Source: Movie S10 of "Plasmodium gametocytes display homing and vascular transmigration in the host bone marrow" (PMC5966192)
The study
The authors use the rodent malaria parasite Plasmodium berghei and intravital microscopy of living, anaesthetised mice to examine where gametocytes, the sexual blood stages taken up by mosquitoes, are located in host tissues and how they behave there.

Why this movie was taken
It is one of several similar recordings of purified gametocytes in a UBC-GFP mouse, which expresses GFP from the ubiquitin promoter in all tissues (green; vessel walls are visible because GFP accumulates there). Parasites, which sit inside red blood cells, express mCherry (red). Single panel; printed labels mark sinusoids (S), parenchyma (P) and vasculature (IV). The organ is not stated in the available caption; the study filmed mainly bone marrow and spleen. The printed clock runs from 0.0 to 39.8 s, about 0.2 s per frame. The scale bar is probably 20 µm, as in the sibling movies.

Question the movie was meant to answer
Where are the gametocytes relative to the labelled compartments, and does each one change position or shape, or cross between compartments, during the recording?

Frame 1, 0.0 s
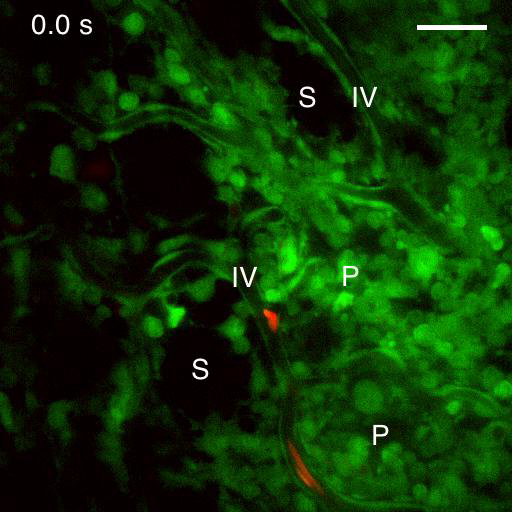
The tissue is a living haematopoietic organ, probably bone marrow or spleen, where blood passes through narrow vessels and wide sinusoids while blood cells mature in the parenchyma between them. Host cells make GFP, so the crowded parenchyma and thin vessel walls are labelled; the sinusoids and vessel lumens are dark, probably because they hold mostly red cells and plasma with little GFP. The mCherry gametocytes lie inside host red cells, so their outlines approximate the infected cell. In other work, *Plasmodium* sexual stages develop partly outside the circulation in bone marrow and must regain blood flow to reach a mosquito. The recording tests whether these mature cells stay put, deform or cross a wall.

Two gametocytes stand out at the start. One, compact and wedge-shaped, sits at the margin of the narrow vessel beside the central sinusoid; a single optical section cannot settle whether it is just inside the wall, within it or outside. The other lies farther along what appears to be the same vessel and is drawn into a slender spindle that follows the curve of the wall, apparently within the lumen. If the scale bar is 20 µm, it is roughly 18 µm long, well beyond a resting mouse red cell, which suggests squeezing in a capillary-width channel, though movement during scanning could lengthen it. Neither motility nor crossing can be judged yet.

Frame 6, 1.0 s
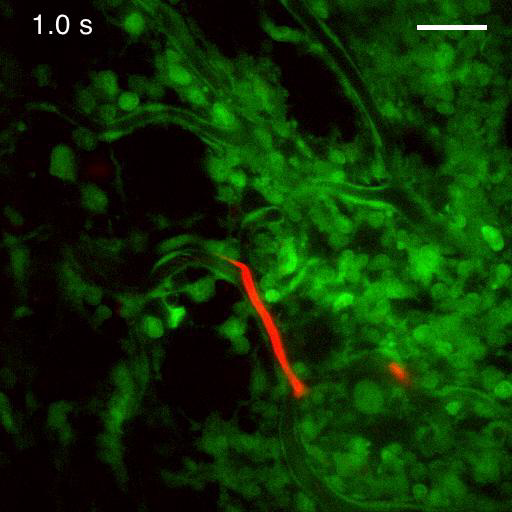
The gametocytes are being carried passively by blood flow. Both starting cells are gone from their positions within 0.2 s, and over the next second mCherry bodies appear for single frames, first at the bend of the central vessel, then in the vessel beside the upper sinusoid, then in each again. Clearing tens of micrometres in 0.2 s implies at least hundreds of micrometres per second, as expected for blood flow in small vessels and too fast for crawling; individual cells cannot be followed between frames. Vessel walls and parenchymal cells hold still, so tissue motion is not the cause.

The present streak follows the central lumen to a branch point for about 45 µm (if the bar is 20 µm), too long for one infected red cell, so motion during scanning probably stretches it. That weakens my earlier squeezing reading, and the first wedge was probably also in the lumen. A blurred gametocyte now lies among parenchymal cells, perhaps in an out-of-focus capillary; no crossing is visible.

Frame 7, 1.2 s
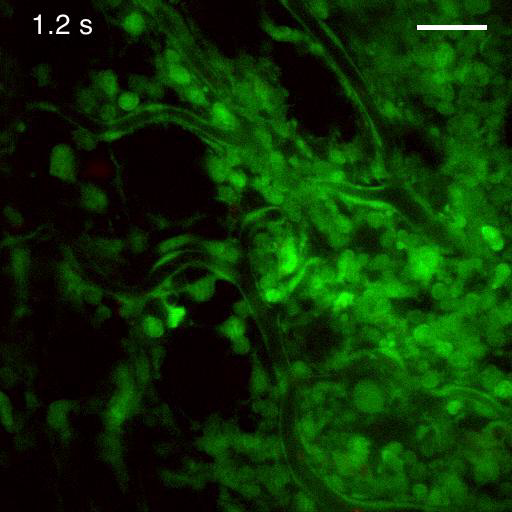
Blood flow has cleared both bright gametocytes from the imaged section within 0.2 s, so neither was lodged in the vessel or held in the tissue. With the streak gone, the GFP-outlined central vessel shows an open lumen roughly 5-8 µm wide (if the bar is 20 µm), about the width of a red cell, with no visible wall damage or leftover mCherry. This fits a gametocyte-infected cell that passes through in near single file without sticking to the endothelium; its direction cannot be read from one frame.

The vessel forks at the lower end of the former streak, and a dark side branch runs under a thin, arched wall toward the spot where the second, blurred gametocyte lay. I placed that cell among parenchymal cells, but it was probably in this branch, since no parenchymal cell could leave so fast. A very dim mCherry-channel patch stays put in the left sinusoid, perhaps a deeper gametocyte or autofluorescence. No wall crossing is visible.

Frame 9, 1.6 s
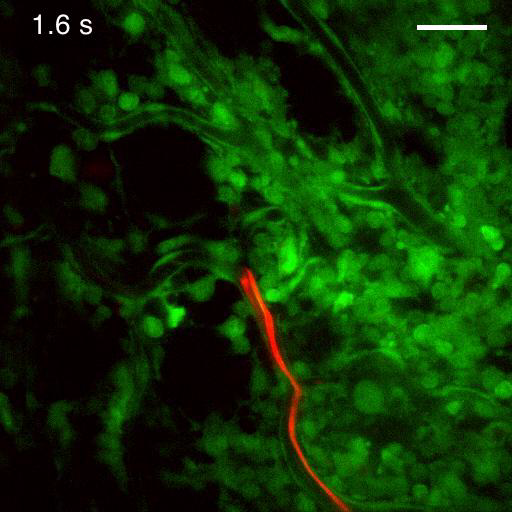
Blood flow carries another gametocyte, or a short train of them, through the central vessel, which was empty of bright parasites until this frame. Its mCherry trace runs from the bend past the fork and down the main limb for about 75 µm (if the bar is 20 µm). No single infected red cell is that long, so the cell was probably swept along at nearly the pace of the line scan, implying several hundred micrometres per second or more. If the scan ran from top to bottom, flow here heads from the bend toward the fork and beyond. The split upper end may mean two cells side by side or one folded cell.

The trace bends with the GFP-outlined walls and is narrower than the lumen, with no sign of arrest or crossing. A sharper mCherry body also appeared briefly in the side branch at 1.4 s, about 19 µm nearer the fork than the one at 1.0 s, leaving only a faint trace near the fork now. Two bodies at different points along the same line, with none between them at 1.2 s, support that branch as a perfused channel rather than parenchyma. The dim patch in the left sinusoid still has not moved.

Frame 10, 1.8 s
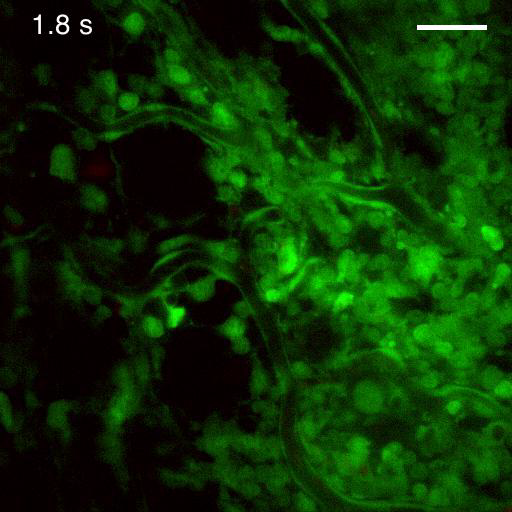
Blood flow has again emptied the central vessel within 0.2 s, so the gametocyte or short train that passed at 1.6 s neither lodged at the bend or fork nor stuck to the endothelium. The GFP-outlined walls are continuous and unchanged around the open lumen, with no bright mCherry left inside or just outside them, which argues against a crossing here. The bright passages at 1.0 and 1.6 s, with an empty lumen after each, suggest infected cells arriving singly or in small groups rather than as a continuous stream.

The now-visible lumen is roughly twice as wide as the earlier mCherry trace, so the parasites probably travelled in the core of the flow, clear of the walls, perhaps in edge-on or elongated red cells. A very faint mCherry-channel signal remains in the side branch, too weak to tell out-of-focus parasites from background. The dim patch in the left sinusoid stays in place.

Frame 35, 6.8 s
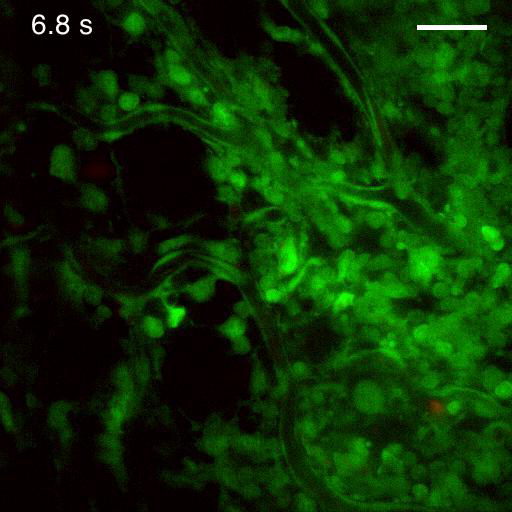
The vessels keep delivering gametocytes in bursts, and many more channels prove to be perfused. Streaks ran through the vessel beside the upper sinusoid at 3.2, 3.4 and 5.4 s, the latter two with a second infected cell at the junction below, and each site was clear in the next frame. The central vessel carried one at 3.8 s. Infected cells also came through a channel left of the bend at 4.6-5.6 s and, at 3.2 s, near the head of a limb that reaches the bend from above. At 5.2 s mCherry bodies lay in several channels at once, including two in the side branch.

Bodies in that branch at 5.2, 6.0 and 6.8 s lie successively farther from the fork, as if one cell crept outward, but nothing is visible there in the three frames between each sighting. Separate infected cells passing through quickly explain them better, and they give no flow direction. The last is dimmer, beside a small round GFP cell, probably because the capillary dips out of focus; whether it is inside the wall cannot be read from its position alone.

GFP-bright bodies newly visible in the upper vessel and at its junction are probably passing leukocytes. The left sinusoid patch has not moved.

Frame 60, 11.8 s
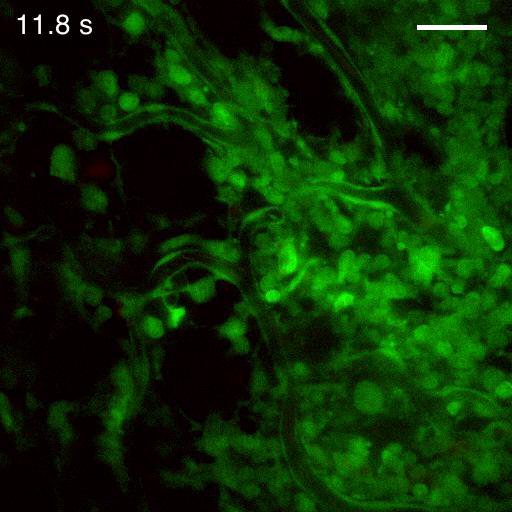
Blood flow keeps gametocytes passing in brief visits throughout this interval, with bodies visible in about half the frames, much as before. The body in the side branch is gone by 7.0 s, so it did not settle beside the round GFP cell.

Streaks crossed the central vessel or its lower limb at 8.0, 8.6 and 9.6 s, and pairs of infected cells came through the channel left of the bend at 7.8, 10.6 and 10.8 s. At 9.2 s, a gametocyte or short train streaked through the vessel beside the upper sinusoid, over nearly 60 µm (if the bar is 20 µm), and had gone by 9.4 s. The trace keeps to the lumen and stops short of the dark sinusoid, so the GFP-lined wall looks uncrossed. Single bodies also appeared in the limb above the bend at 9.0 and 9.4 s, and among parenchymal cells beside a curved GFP strand at 10.8 s, probably in a capillary there.

The GFP-bright bodies in the upper vessel and at its junction were gone by 7.0 s, probably leukocytes carried on. No bright gametocyte is in focus now, only very faint mCherry in the wider channel below the junction. The patch in the left sinusoid is still fixed.

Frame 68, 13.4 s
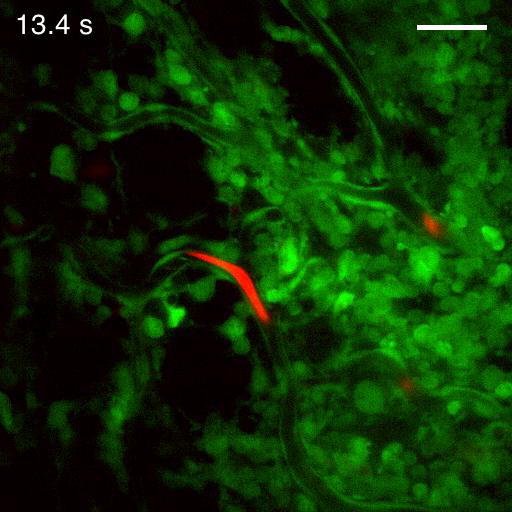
Blood flow brings several gametocytes through after a gap of only about three frames (11.8-12.2 s) with no bright parasite in focus. One infected cell, or a close pair, streaked through the vessel beside the upper sinusoid at 12.4 s and was gone by 12.6 s. Another now rounds the bend of the central vessel, which held no bright parasite at 13.2 s. Its trace, about 33 µm long if the bar is 20 µm, follows the curved GFP-lined wall inside the lumen, so its bent shape probably reflects the vessel's path and motion during scanning, not active bending.

In the wider channel below the upper junction, a gametocyte looks compact. Flow there may be slower, although a path across the scan direction would also shorten it.

Bodies in the side branch at 12.6, 13.0 and 13.4 s show it is still perfused. They lie first midway, then nearer the fork, then farther out beyond the round GFP cell, with empty frames between, so they are separate infected cells rather than one slow one. No wall crossing is visible, and the left sinusoid patch has not moved.

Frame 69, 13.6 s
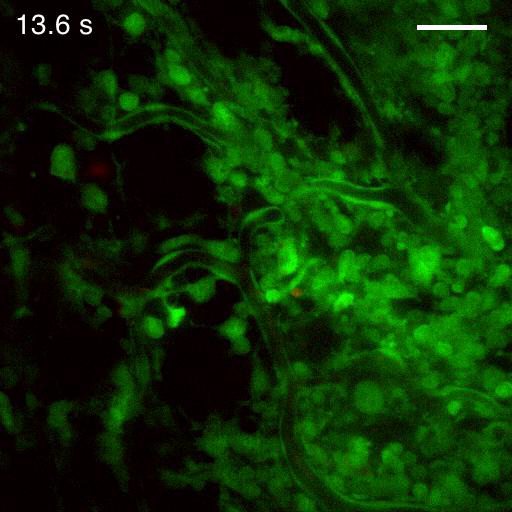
Blood flow has cleared all three gametocytes within 0.2 s: the bent one in the central vessel, the compact one below the upper junction and the blurred one beyond the round GFP cell. None was held by the endothelium. The compact cell's disappearance weakens my suggestion of slower flow there, although it could also have left the focal plane.

The emptied central vessel shows continuous GFP-lined walls and a second dark limb joining at the bend from above. Infected cells appeared along that limb earlier (3.2, 9.0 and 9.4 s), so they have more than one route through this site.

A small, dim mCherry body, about 3 µm across if the bar is 20 µm, now lies beside a curved GFP strand roughly 10 µm from the central lumen, along the same strand where one showed at 10.8 s. It is probably part of an infected cell in a capillary crossing the plane; with no track linking it to the vessel, it is not evidence of crossing. The left sinusoid patch has not moved.

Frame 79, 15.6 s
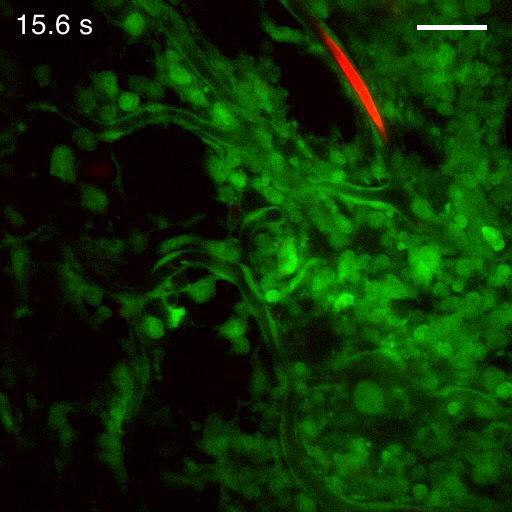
Blood flow is still feeding gametocytes into several vessels in turn, and none of the bright ones stays. Two compact bodies travelled along the lower central limb at 14.2 s, about 14 µm apart and each roughly 5 by 8 µm (if the bar is 20 µm), close to single infected red cells. That supports small groups behind the long traces. At 14.8 s a short streak crossed the channel left of the bend, and at 15.0 s a broken trace ran from the arched end of that channel round the bend and down the central vessel to the fork, gone by 15.2 s. These channels therefore connect.

A gametocyte now streaks for about 39 µm inside the walls of the upper vessel. The small body 10 µm from the central lumen had gone by 13.8 s, and another showed farther along the strand at 14.0 s, consistent with capillary transit.

A GFP-bright cell, probably a leukocyte, reached the upper junction at 14.4 s and has since moved about 7 µm along the wall of the wider channel, near 6 µm/s. That is far slower than the gametocytes and fits rolling on the endothelium in the direction of flow, from the junction into the channel. GFP-bright streaks also lie in the central lumen now, probably faster leukocytes. No crossing is visible.

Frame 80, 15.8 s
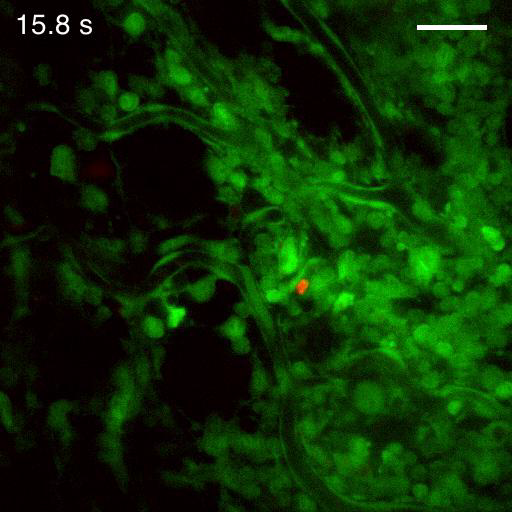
Blood flow has cleared the upper vessel within 0.2 s, leaving a narrow open lumen between continuous GFP-lined walls. That gametocyte, or short train, was in transit and left no mCherry behind in the wall or beside it.

A compact mCherry body, about 3 by 5 µm if the bar is 20 µm, now lies against the curved GFP strand roughly 10 µm from the central lumen, close to where a similar body came and went at 13.6 s. Repeated visits along this strand support my reading of a perfused capillary with the strand as part of its wall. The body is probably an infected red cell crossing the thin focal plane; no path from the central vessel is visible, so a wall crossing is not shown.

A GFP-bright streak more than 20 µm long now lies in the central lumen below the bend, where two shorter ones lay at 15.6 s. These are probably leukocytes drawn out by fast flow and scanning, in contrast to the GFP-bright cell in the wider channel below the upper junction, which has barely advanced along the wall. The left sinusoid patch has not moved.

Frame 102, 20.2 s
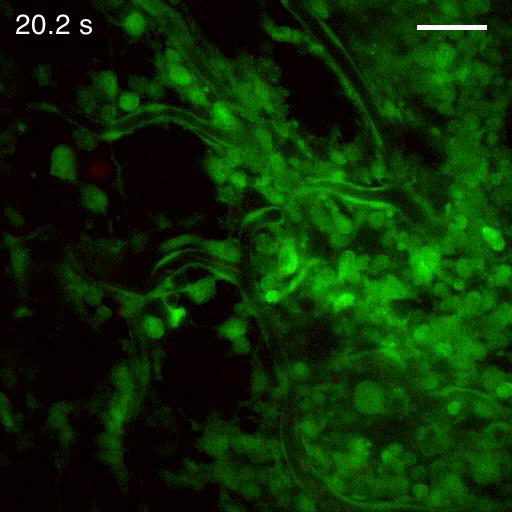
Gametocyte traffic now peaks: blood flow brought bodies into up to five places at once between 16.6 and 18.8 s. At 16.8 and 17.8 s infected cells lay at the same time in the channel left of the bend, the central vessel and the capillary beside the curved GFP strand. At 17.4 and 18.6 s others streaked round the bend while one reached the far end of the lower limb. Each site was clear within a frame or two. The body seen beside the strand at 15.8 s had gone by 16.0 s, and the strand's later visitors left nothing behind, which fits capillary transit rather than entry into parenchyma.

Bodies in the side branch at 18.0, 18.8, 19.4 and 19.8 s lay successively closer to the fork, as one slow cell might. Frames between them are empty, and another body lay farther out at 19.0 s, so these are probably separate cells.

The GFP-bright leukocyte below the upper junction kept moving along the wider channel, another 11 µm by 17.6 s (if the bar is 20 µm), about 6 µm/s, then faded as it probably left the focal plane. This looks like rolling, while gametocytes in the same channel were gone in one frame.

No bright gametocyte is in focus now, and no wall crossing is visible. The left sinusoid patch has not moved.

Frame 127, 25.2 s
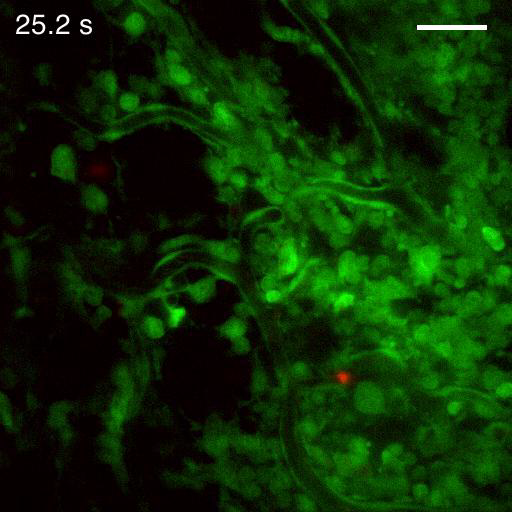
Blood flow keeps delivering gametocytes, singly and in small groups. At 20.8 s three bodies lay along one path, in the arched channel, below the bend and at the fork. Two streaks filled parts of the upper vessel at 22.2 s, and at 24.0 s a trace of about 42 µm (if the bar is 20 µm) ran down the central vessel, again gone by the next frame. Just before it, two slender bodies about 18 µm apart lay in the channel left of the bend at 23.6 s, and one nearer the bend at 23.8 s; this order suggests, without proving, flow from that channel into the central vessel. At 22.8 s an mCherry trace overlapped a GFP streak at the bend, perhaps an infected cell passing with a leukocyte.

At 24.8 s a body sat at the central vessel's edge, in line with the curved GFP strand, so that capillary probably opens there.

One compact gametocyte, about 4-5 µm across, now lies in the side branch under the arched wall, roughly 15 µm from the fork. A body lay about 9 µm farther out at 25.0 s; if it is the same cell, it moves toward the fork at about 50 µm/s. The nearby walls look unchanged, no crossing is visible, and the left sinusoid patch has not moved.

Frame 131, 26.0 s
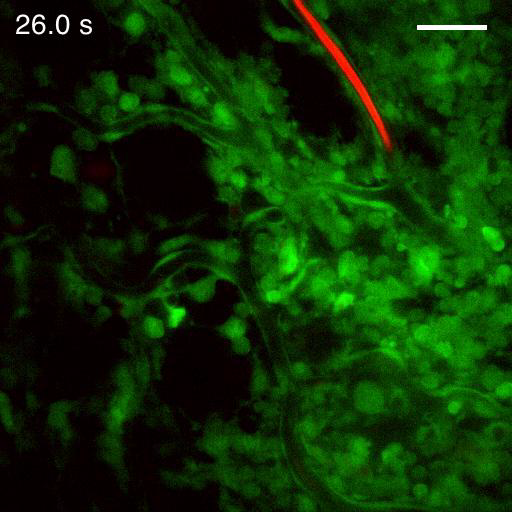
Blood flow sends a gametocyte, or a short train, down the vessel beside the upper sinusoid, which held no bright parasite at 25.8 s. Its mCherry trace runs at least 50 µm from the edge of the field to just above the junction (if the bar is 20 µm). At only 2-3 µm wide, it probably records an infected red cell in the core of fast flow, stretched by scanning. It bends with the GFP-lined walls and stays between them, so nothing reaches the neighbouring sinusoid or parenchyma.

The compact gametocyte in the side branch was gone by 25.4 s, so it did not lodge there. At 25.6 s, a compact body lay about 10 µm away against the arched wall, and a blurred one lay beyond the round GFP cell; both were gone by 25.8 s. The first could be the same cell briefly leaving focus, or another arrival. Overlap with the arched wall for one frame, with no mCherry left behind, does not show crossing. The left sinusoid patch has not moved.

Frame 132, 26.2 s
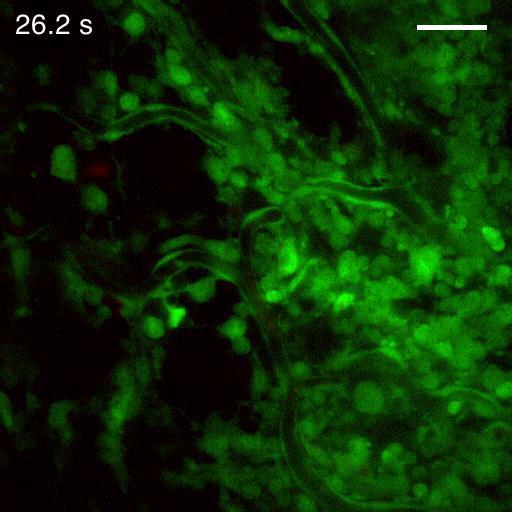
Blood flow has carried the gametocyte, or short train, out of the upper vessel within 0.2 s, so it neither lodged above the junction nor stuck to the endothelium. The vacated lumen is about 5-6 µm wide if the bar is 20 µm, roughly twice the width of the mCherry trace, again consistent with transport in the core of the flow. The GFP-lined walls are continuous and no mCherry remains in them, in the adjacent sinusoid or in the parenchyma, so nothing here indicates crossing.

Below the junction, two GFP-lined walls still enclose a dark channel that narrows toward the limb above the central vessel's bend. It might offer infected cells a route between these vessels, but no gametocyte has been seen along it, so the link is a guess; the visible traffic leaves the junction by the wider channel instead. The left sinusoid patch looks a little brighter in this frame but stays fixed, within what noise or a slight change of depth would give.

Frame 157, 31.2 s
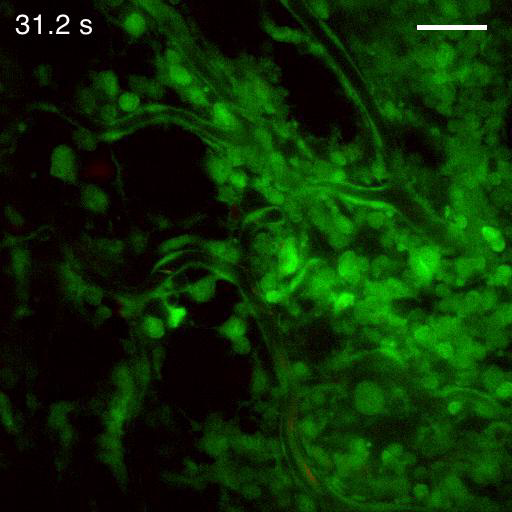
Blood flow is still moving gametocytes through, a few at a time, and the bodies among parenchymal cells continue to fall on the side branch. At 27.0 s two compact mCherry bodies lay about 10 and 39 µm along it from the fork (if the bar is 20 µm), both gone by 27.2 s; two more lay together near its arched top at 28.6 s, and another there at 30.4 s was gone by 30.6 s. Earlier visitors occupied these same places, so they are best read as infected cells in one perfused capillary rather than residents of the parenchyma.

Streaks rounded the bend at 26.6, 27.6 and 28.8 s, each with its upper end in the arched channel left of the bend, again showing that this channel and the central vessel connect; each was gone by the next frame. Single bodies in the limb above the bend at 26.4 and 29.0 s show it is perfused too.

Another GFP-bright cell, probably a leukocyte, moved a few micrometres along the wider channel below the upper junction between 29.2 and 30.2 s. Now a faint mCherry trace follows the lower limb inside its walls, brightest at its far end, probably a fast or slightly out-of-focus cell. No crossing is visible, and the left sinusoid patch remains fixed.

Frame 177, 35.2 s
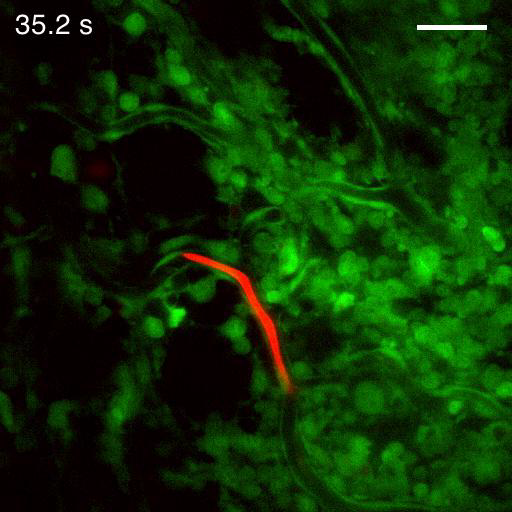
Blood flow now sends a bright gametocyte, or a short train, from the arched channel left of the bend, round the bend and down the central vessel to the fork. Its unbroken mCherry trace is about 54 µm long and 3 µm wide (if the bar is 20 µm), and was absent at 35.0 s. It follows one lumen, as did a three-part trace at 31.4 s along the same path, probably a small group. Two slender bodies farther left at 31.8 s and another there at 33.2 s were probably using the same route, though direction is not resolved.

Host cells show two behaviours here. At 31.8 s, a GFP-bright streak more than 20 µm long followed much of this path and was gone by 32.0 s, probably a leukocyte in fast flow; a host cell can thus give a long trace, which supports passive transport with scan stretching over parasite shape change. In the wider channel below the upper junction, another GFP-bright cell moved along the wall at about 6-7 µm/s from 32.2 to 33.4 s and then faded, as a rolling leukocyte would. A gametocyte near the channel's mouth at 32.6 s was gone by 32.8 s.

Single bodies also appeared briefly around the round GFP cell; none stayed. The trace stays between the walls, no crossing is visible, and the left sinusoid patch remains fixed.

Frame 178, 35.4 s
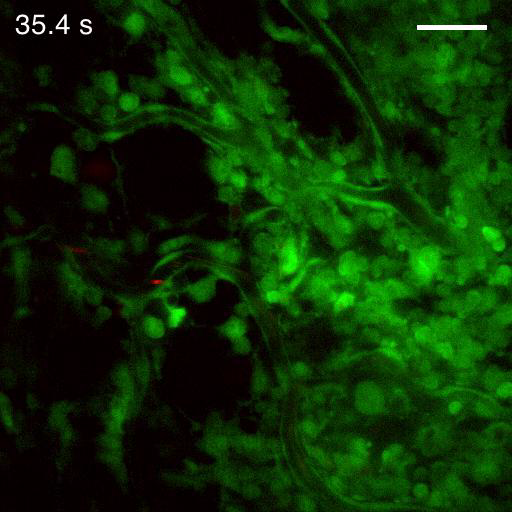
Blood flow has cleared the long gametocyte, or train, from the central vessel within 0.2 s, again without retention at the bend or fork. The emptied lumen is about 6 µm wide (if the bar is 20 µm), roughly twice the trace, and its GFP-lined walls run unbroken from the arched channel into the lower limb, supporting one shared lumen. Only a very faint mCherry-channel haze remains inside, too weak to assign to a cell.

Two small mCherry bodies now lie left of the bend, one at the mouth of the arched channel and a fainter one about 24 µm farther out, probably infected cells on the same route. The nearer is about 3 µm long but only 1 µm thick, thinner than a red cell. Motion against the scan would flatten it where the channel slopes up toward the arch, just as motion with the scan stretches cells in the descending limb; that fits one-way flow, though a thin optical slice could also explain it. No crossing is visible, and the left sinusoid patch remains fixed.

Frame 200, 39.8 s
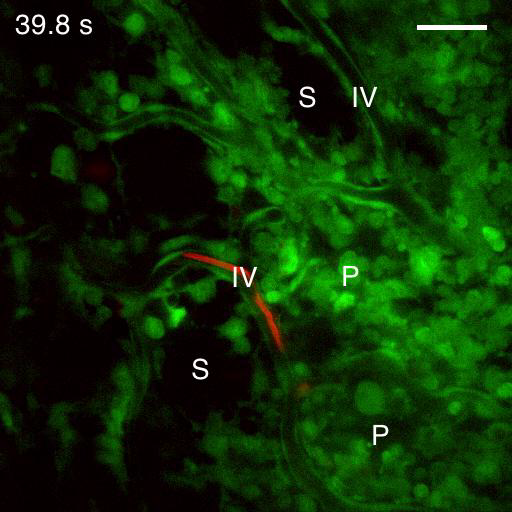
Blood flow is still carrying gametocytes through the vessels as the recording ends, with no sustained arrest or wall crossing visible among the bright cells. Streaks filled the upper vessel at 35.6 s (about 60 µm if the bar is 20 µm) and part of it at 36.6 s, each gone in the next frame. Infected cells came and went at the mouth of the arched channel at 36.2, 36.8 and 38.2 s. The central vessel, clear at 39.4 s, now holds a trace of about 42 µm, probably one scan-stretched infected cell or a short train, although the printed label hides its middle.

The labels confirm that the central and upper streaks are intravascular, beside sinusoids. Bodies in tissue labelled parenchyma lay in the side branch at 37.6, 38.4, 39.2 and 39.6 s, in no steady order, and beside the curved GFP strand at 36.6, 38.4 and 38.8 s. Both sites have now had many brief visitors lined up along the same narrow paths, which makes perfused capillaries very likely, although a single optical section cannot show their full walls.

The left sinusoid patch never moved. It gives no GFP signal, which argues against broad autofluorescence and leaves a still, out-of-focus gametocyte as the likelier reading, though not a proven one.

